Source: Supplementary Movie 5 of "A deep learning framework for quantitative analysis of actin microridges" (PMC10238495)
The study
The authors film live, anaesthetised zebrafish embryos at about 48 h post fertilisation and build image-analysis tools to segment and track microridges, the actin-rich protrusions on the apical surface of outer epidermal (periderm) cells.

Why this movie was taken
It belongs to the analysis of fluorescence along individual tracked microridges. Embryos are wild-type background, Tg(actb1:GFP-utrCH), a GFP reporter that labels F-actin; no treatment. Methods say this analysis used cropped centres of periderm cells over the yolk. Left panel: image intensity in false colour (blue low, red high, scale 0-255), axes in µm, field about 8 by 4 µm; a magenta box marks the microridge analysed. Right panel: intensity (I_p) against position along that microridge (δ_l, µm), one coloured line per time point, labelled in minutes. Confocal, 40x; printed clock 10.6 to 14.5 min, about 0.6 min between labelled times. The box differs between first and last frames; whether it follows one microridge or more is not stated.

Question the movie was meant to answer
How is the actin signal distributed along a microridge, and does that distribution change over time?

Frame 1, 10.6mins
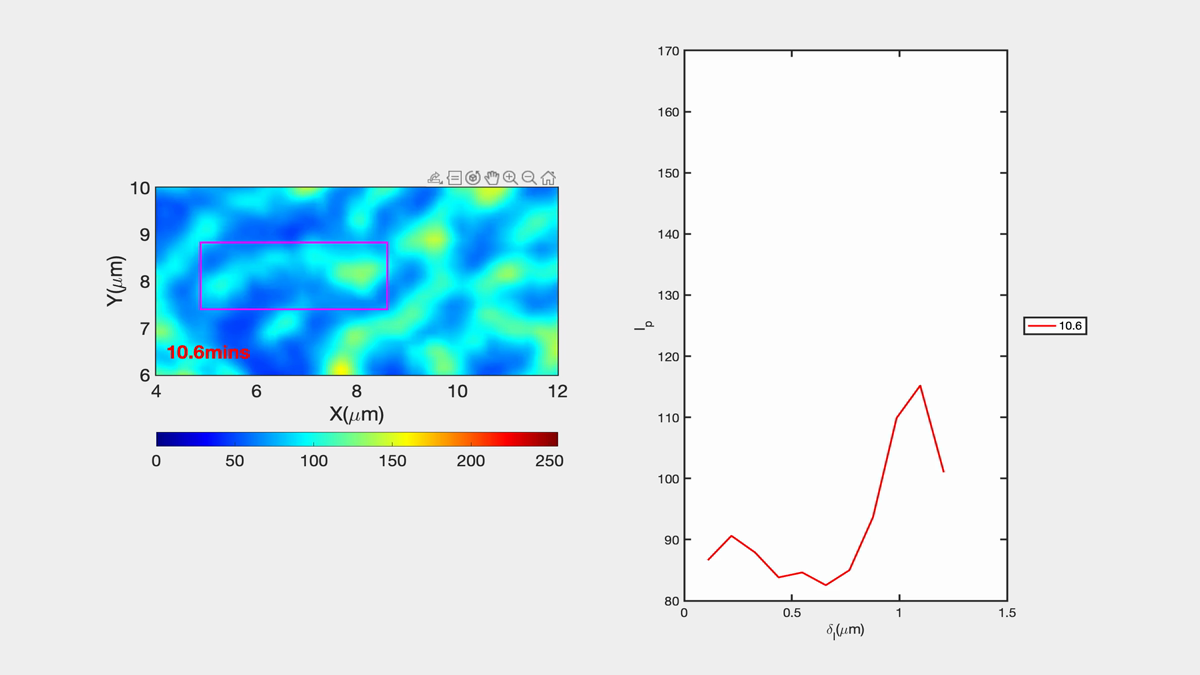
The outer skin cells of the embryo, the periderm, carry microridges on their apical surface: long, narrow membrane folds held up by branched F-actin. Other work shows that ridges assemble when short actin pegs coalesce, which needs Arp2/3 and cortical myosin contraction (PMC7535935), and that formed ridges keep bending, merging and breaking; blocking myosin II in larvae did not change their length (PMC4309568). Keratins reinforce mature ridges (PMC7535935), and the folds are thought to help hold mucus on the skin. The GFP-utrophin calponin-homology probe binds filaments rather than monomers and favours the more stable ones (PMC4309568), so its intensity reports local F-actin, though ridge height and focus also contribute. The experiment asks whether that actin is spread evenly along a ridge and whether the pattern lasts over minutes.

At 10.6 min the cell surface already bears a branching network of ridges separated by actin-poor valleys, with denser patches scattered along it. The boxed ridge is uneven: its signal stays near 83–91 over the first 0.8 µm or so, then climbs to about 115 near 1.1 µm before dropping to about 101, matching the dense patch toward one end of the box. That patch is probably a local concentration of filaments, perhaps where a peg has joined or actin is being nucleated, but one time point cannot separate a stable store from a passing burst.

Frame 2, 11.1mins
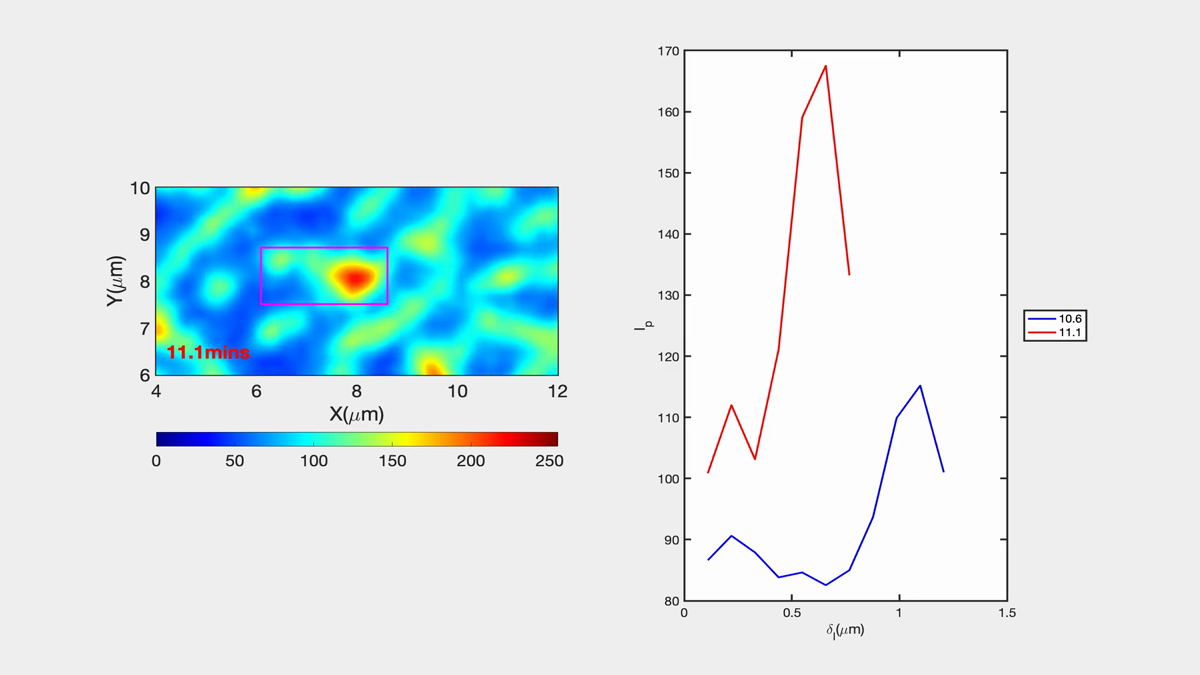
The ridge concentrates F-actin at one end while losing its connection at the other. In about half a minute the dense patch seen earlier intensifies where it stood, its peak in the trace rising from about 115 to 167. The rest of the ridge gains only modestly, to about 101–112, and the neighbouring patch toward the branching ridges barely changes, so a focus shift alone is unlikely to explain the local surge, though it may contribute to the sharper network.

The far end now stands apart as a round, peg-like spot, and the tracked ridge is about a third shorter. The peak's move from 1.1 to 0.66 µm therefore mostly reflects lost length, since the patch stays next to the same end. Plotted distances are much shorter than the box, so only relative lengths are safe.

A burst of Arp2/3 nucleation or myosin-driven compaction of existing filaments could produce this; neither is labelled. The earlier patch was thus not a fixed store.

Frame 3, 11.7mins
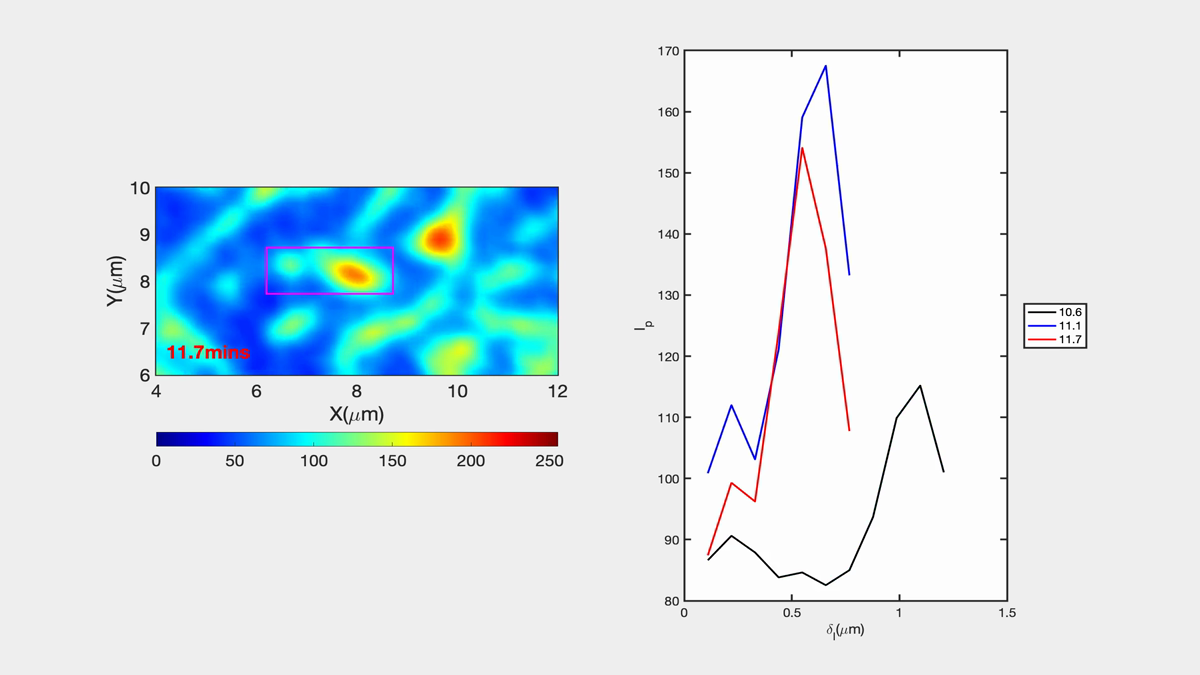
The tracked ridge keeps its dense actin patch while a separate surge builds in the adjacent ridge. The ridge's peak falls from about 167 to 154, but signal across the whole cell dims by a similar or slightly larger fraction, so this drop alone does not show filament loss. Within the ridge the balance does shift a little: the tip beyond the patch falls from about 133 to 108 and the opposite end to about 87–99, while the inner flank holds steady, so the patch looks more elongated. The one-step shift of its peak is too small to call movement, and tracked length is unchanged.

The neighbouring patch, almost static before, now becomes the strongest in view. Because it rises by nearly half while the cell as a whole dims, this gain is local. The actin-poor gap between the two shows no sign of transfer, so the neighbour's patch is probably a local pulse of nucleation or contraction.

Behind the tracked patch, the ridge's weaker end is rounding into a bead joined by a thin neck, and the previously separated peg dims somewhat more than the cell does. Actin thus remains concentrated in the same part of this ridge for at least half a minute after its surge, while a nearby ridge surges on its own.

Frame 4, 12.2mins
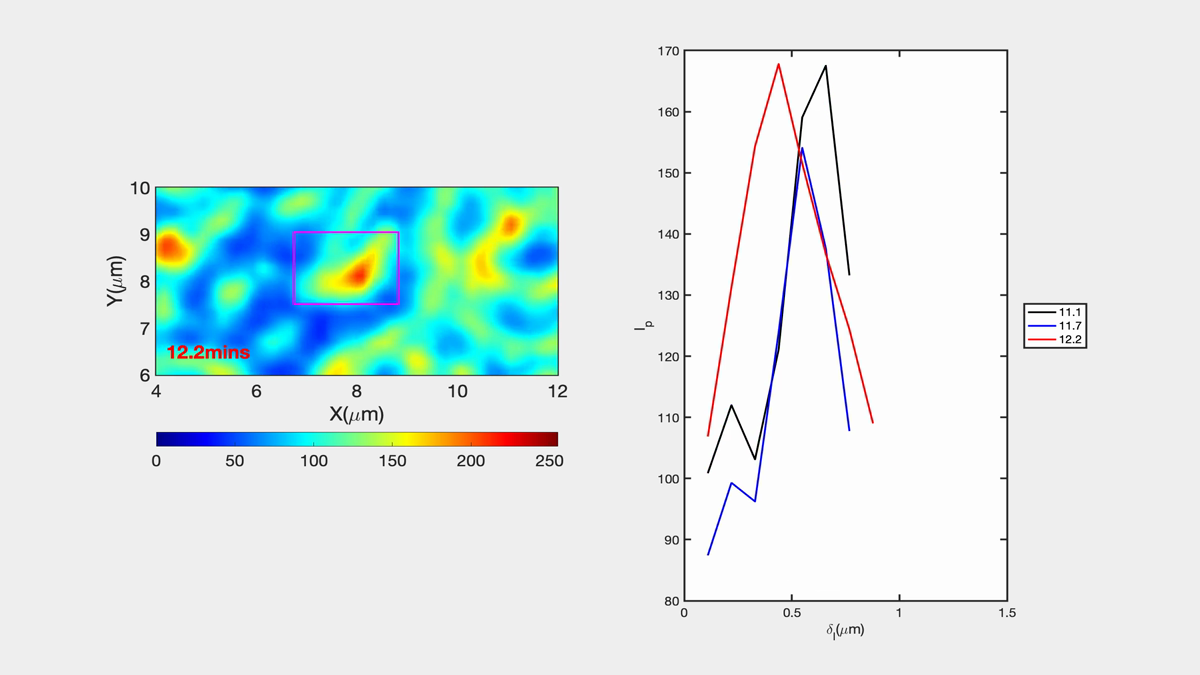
The view labelled 12.2 min probably does not show the next stage of this ridge. Almost the whole ridge network changes at once: similarity to the previous view falls to about 0.35 even after allowing for drift, where earlier steps gave about 0.8. The whole-cell film of this same cell shows the mismatch everywhere, and this view instead matches views recorded near the start of the series (about 0.8). The simplest explanation is an early time point filed out of order, not a cell that rebuilt its surface in half a minute. A focus shift or tissue deformation is a weaker alternative.

Taken by itself, the boxed structure is a short actin-rich ridge with one dense patch, peaking near 168 and falling to about 107 and 109 at its ends, with an arm bending up along one side. Its near-symmetric profile shows that ridges on this cell can carry actin in a central patch as well as near one end. It should not be joined to the 11.7 min trace as a recovery of the patch or a loss of the neck and bead, because the two outlines probably do not follow one ridge through one interval. Whole-field signal is also about a third higher here, so absolute values cannot be compared closely.

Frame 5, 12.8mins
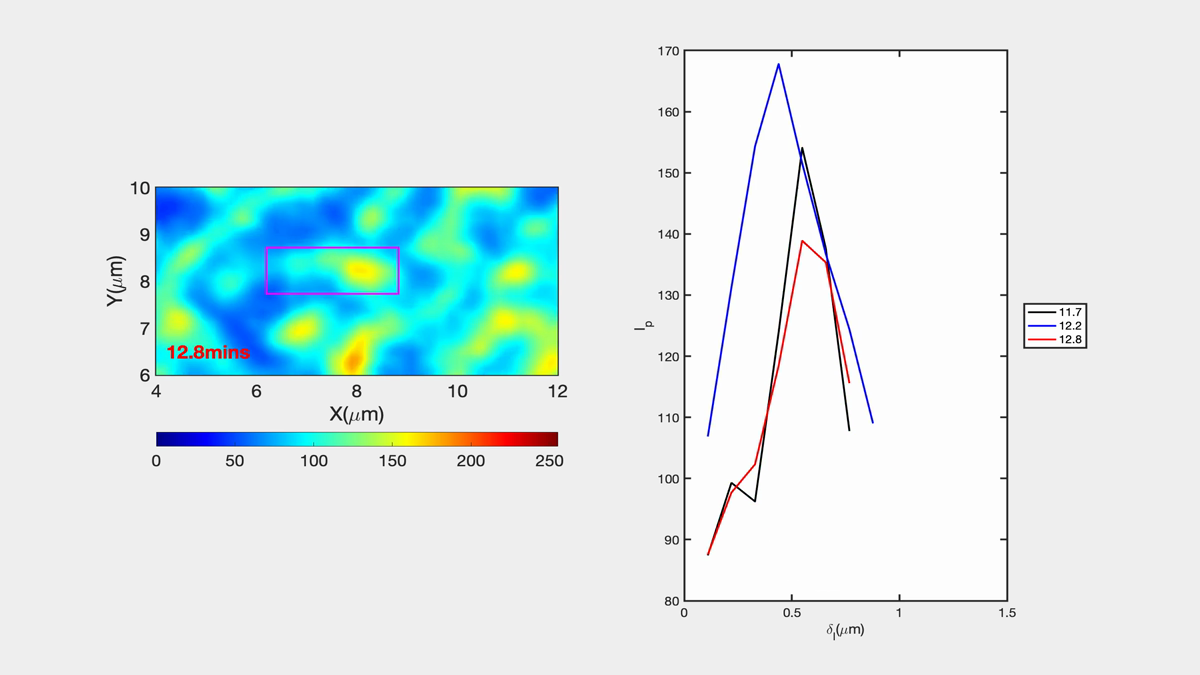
The network seen at 11.7 min is back, and the tracked ridge has lost F-actin from its dense patch while keeping the patch in place. This view matches 11.7 min as closely as successive views normally match, which supports reading the 12.2 min view as misplaced and 11.7 to 12.8 as one step of about half a minute.

Across that step the ridge's peak drops from about 154 to 139 although signal over the rest of the cell rises, so this is a real relative loss. The profile keeps its shape: it starts near 88, climbs to the same position and ends near 116. The former dip at the neck fills from about 97 to 103, turning the bead into a smoother shoulder, and the tip gains slightly.

Nearby ridges change more. The adjacent ridge's strong patch collapses to a broad, moderate zone, while two patches brighten across the valley. Opposite changes at this spacing fit local filament disassembly or relaxed compaction in some places and assembly in others; nothing shows actin passing between them. The site of enrichment outlasts its amount of actin.

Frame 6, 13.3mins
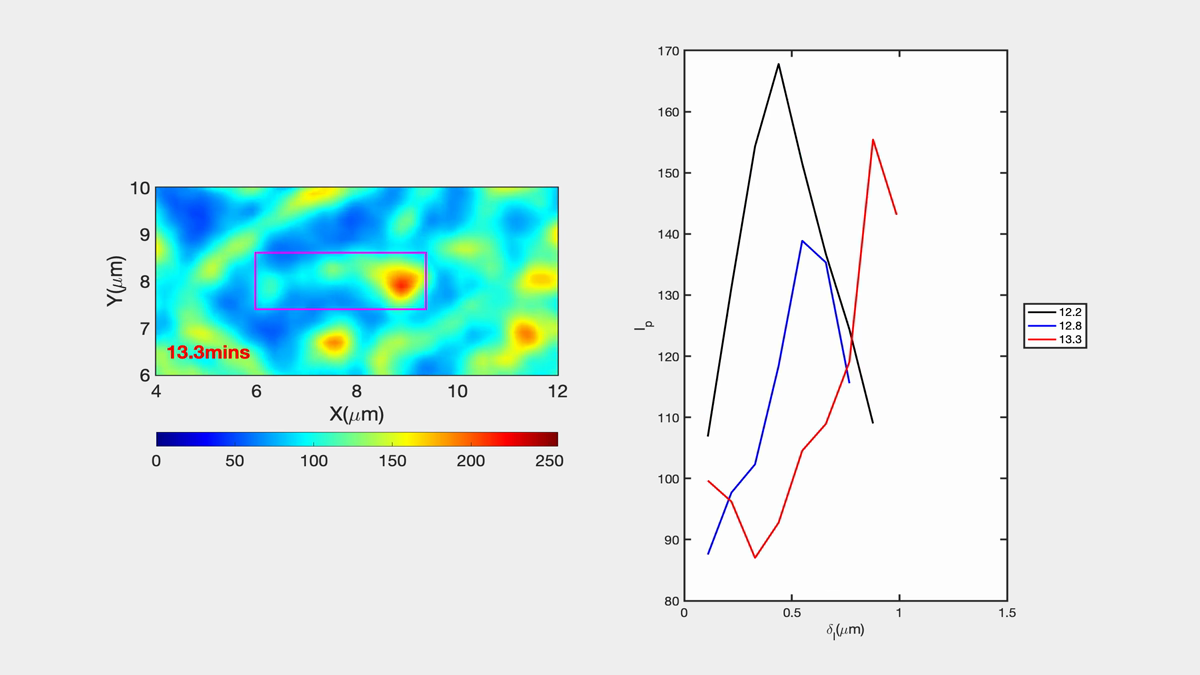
The ridge rebuilds its actin-rich patch near one end and appears to regain its peg at the other. The trace peak rises from about 139 to 155, and the map shows a still denser core, up by over a quarter, so the trace probably underestimates the recovery. Whole-cell signal rises only a little, and one patch across the valley fades, so most of the gain is local.

The round peg that separated at 11.1 min and has stood beyond the weak end since is now included in the ridge. The trace begins near 100 there, dips to about 87 at a thin neck, then climbs, and the tracked length grows by about a third. The link is as strong as the one present at 10.6 min. This is consistent with the peg rejoining, though the bridge is only slightly above the valley signal and could also be a segmentation change.

The peak's shift from 0.55 to 0.88 µm mostly reflects that added length. The patch, the peg and the neighbouring ridges all move together by about 0.6 µm, so the cell surface or embryo shifted. Renewed nucleation or compaction could refill the patch, supporting a recurring site of enrichment whose actin content fluctuates.

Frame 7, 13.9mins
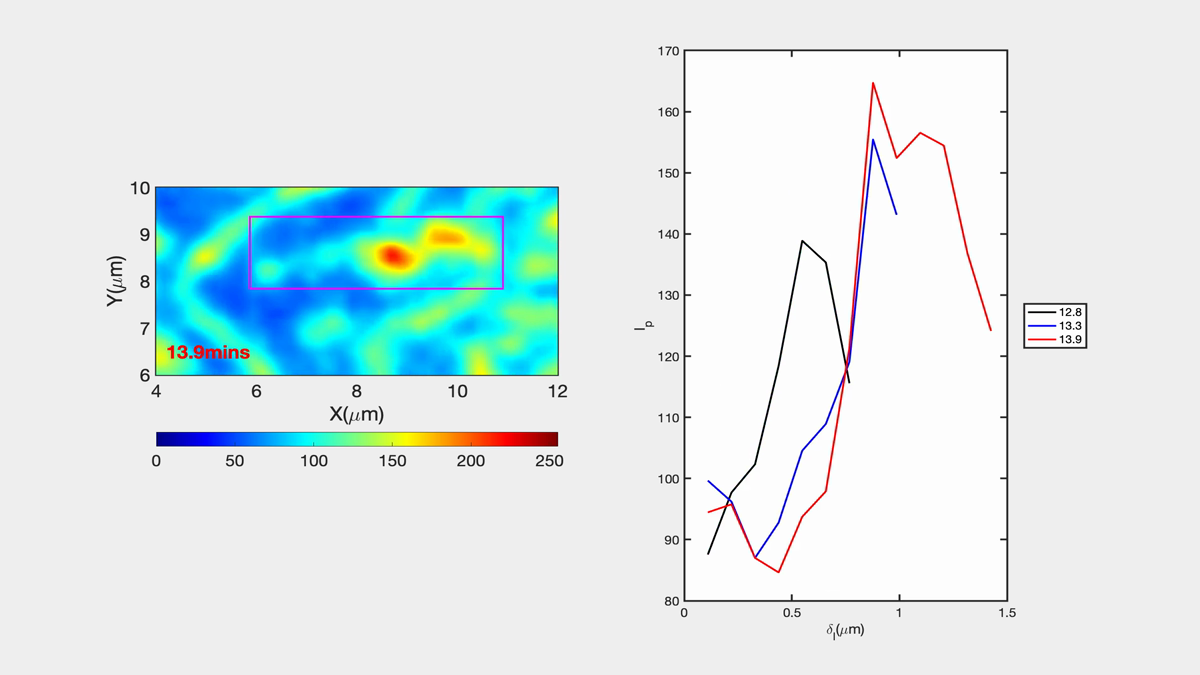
The ridge appears to fuse with a neighbouring actin-rich segment beyond its dense end. At 13.3 min a moderate patch lay there across an actin-poor gap; now a patch in that direction is closer, stronger and bridged to the ridge. The trace dips only to about 152 between the main peak and a second one near 157, and the lowest point between the patches has risen from about 95, so the junction holds real F-actin. Tracked length grows by nearly half through this addition.

The original patch holds or strengthens slightly, from about 155 to 165, while patches across the valley and farther out fade, so general brightening cannot explain the gain. Nucleation at the junction would fit, with or without myosin-driven drawing together; neither Arp2/3 nor myosin is labelled and the surface is still shifting.

The peg stays attached at the opposite end, making a one-frame segmentation error less likely, but its neck remains near 85 and the adjoining shoulder weakens. The ridge thus grows longer while its actin becomes more unevenly distributed, now with two peaks.

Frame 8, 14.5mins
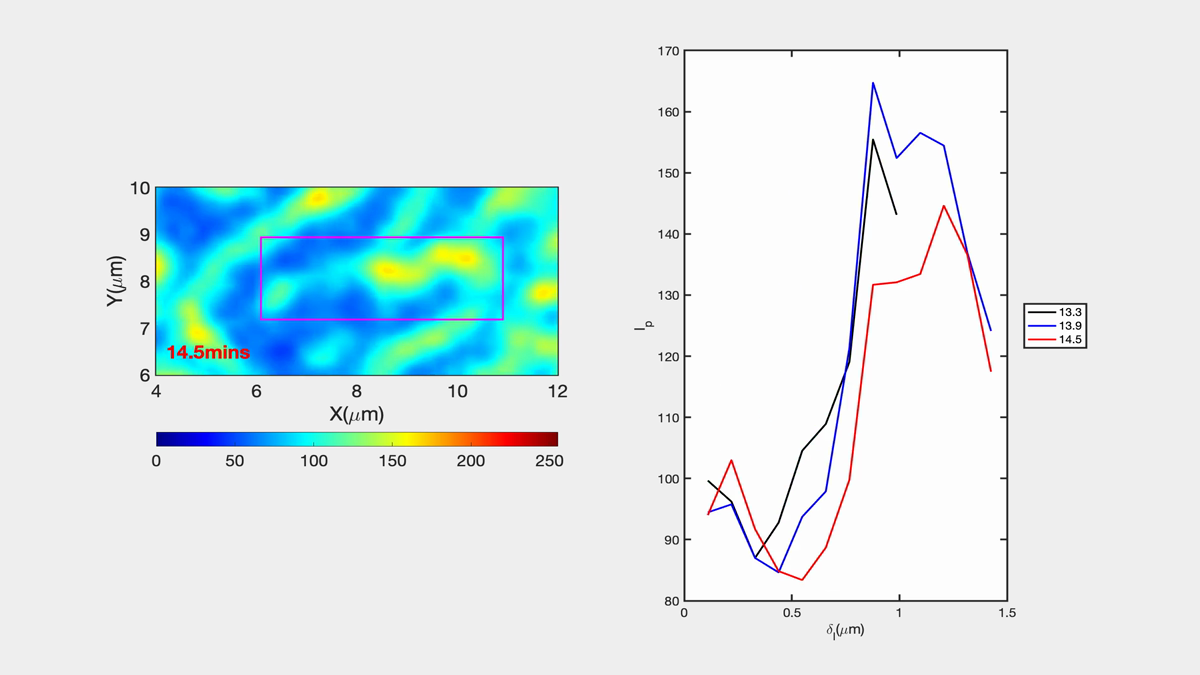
The fused ridge holds together while its original patch loses F-actin, so the strongest point passes to the segment that joined it. The original patch falls from about 165 to 132 and loses its dense core. The joined segment drops less, from about 157 to 145. The dip at the junction disappears into a plateau near 132 and tracked length is unchanged, supporting a real fusion. Nothing shows filaments moving from one patch to the other; unequal disassembly or relaxed compaction is enough.

Toward the peg, the neck widens and its low point remains near 83–85, while the shoulder falls from about 98 to 89 and the peg itself rises to about 103. The link is thus longer but no weaker than before, and about as strong as at 10.6 min: thin, but not visibly splitting. Patches on surrounding ridges brighten and the whole-cell signal is steady, arguing against uniform bleaching, although the surface has shifted again and focus may contribute.

Across the movie the ridge's actin stays uneven, but neither the amount nor the dominant site is fixed, qualifying my earlier idea of one recurring site.

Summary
Periderm cells build apical microridges, membrane folds held up by F-actin. Other work shows that they form from actin pegs through Arp2/3 nucleation and myosin-driven surface contraction (PMC7535935), although blocking myosin II leaves the length of formed ridges unchanged (PMC4309568); neither is labelled here.

At 10.6 min the ridge carries a modest actin patch near one end (about 115, against 83–91 along most of its length). By 11.1 min the patch reaches 167 as a peg separates from the opposite end. It is 154 at 11.7 min, a fall no larger than the whole cell's dimming, then drops to 139 at 12.8 while the cell brightens, and refills to 155 at 13.3, when the same peg appears to rejoin. By 13.9 min the ridge's dense end has apparently fused with a neighbouring segment, and the bridge persists at 14.5 min, when the original patch falls to 132 and the joined segment, at 145, becomes the peak.

The view labelled 12.2 min does not fit this sequence. It resembles early views of the same cell far more than its neighbours, while 11.7 and 12.8 match like successive views, so it is probably an early time point filed out of order. If so, the other seven views span about 3.3 min.

The ridge thus behaves as a filament network continually remodelled by local assembly, loss and joining. Surface drift and focus changes limit comparison of absolute values.

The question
Actin signal is uneven along the ridge at every time point, usually low over one stretch (about 83–100) and highest in one patch near an end. The distribution also changes within about half a minute: the patch surges (10.6–11.1 min), weakens (11.7–12.8) and refills (13.3), two peaks appear (13.9 min) and dominance passes to the joined segment (14.5 min). Between 11.7 and 12.8 min, by contrast, the shape of the profile hardly changes while its height falls. Changes in tracked ends account for much of the peak's shift in position. The symmetric profile at 12.2 min should not be counted as a change in this ridge.

The movie answers the question partly. Unevenness and change are clear, but this is one tracked structure, ridge height and focus affect intensity, plotted distances are shorter than the mapped ridge, and one of eight time points is probably out of sequence.

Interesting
1. The weak stretch keeps a minimum near 83–88 at most times while peaks range from 115 to 167. A steady baseline of filaments could carry a more dynamic pool. Photoconverted actin in microridges fades within a few minutes (PMC4309568), so such a baseline would probably be steady in amount, not made of lasting filaments. Confidence is low, because segmentation may exclude dimmer pixels. Photobleaching recovery (FRAP) of patch and neck, with a membrane marker as a ratio, would test this.

2. The ridge fuses at its actin-rich end, after that patch rebuilds at 13.3 min. Dense tips could be primed for joining. Confidence is low from one event. Comparing tip actin before many fusions with non-fusing tips, then inhibiting Arp2/3 or myosin II, would test it.

3. The peg lost at 11.1 min persists nearby and probably rejoins by 13.3 min; its link then stays near 84–87 to the end, about as strong as before the break. Ridge breaks may be reversible if membrane or keratin still spans the gap. Confidence is moderate for persistence and rejoining and low for a hidden link. Faster z-stacks with membrane and keratin labels would show whether the fold itself breaks.

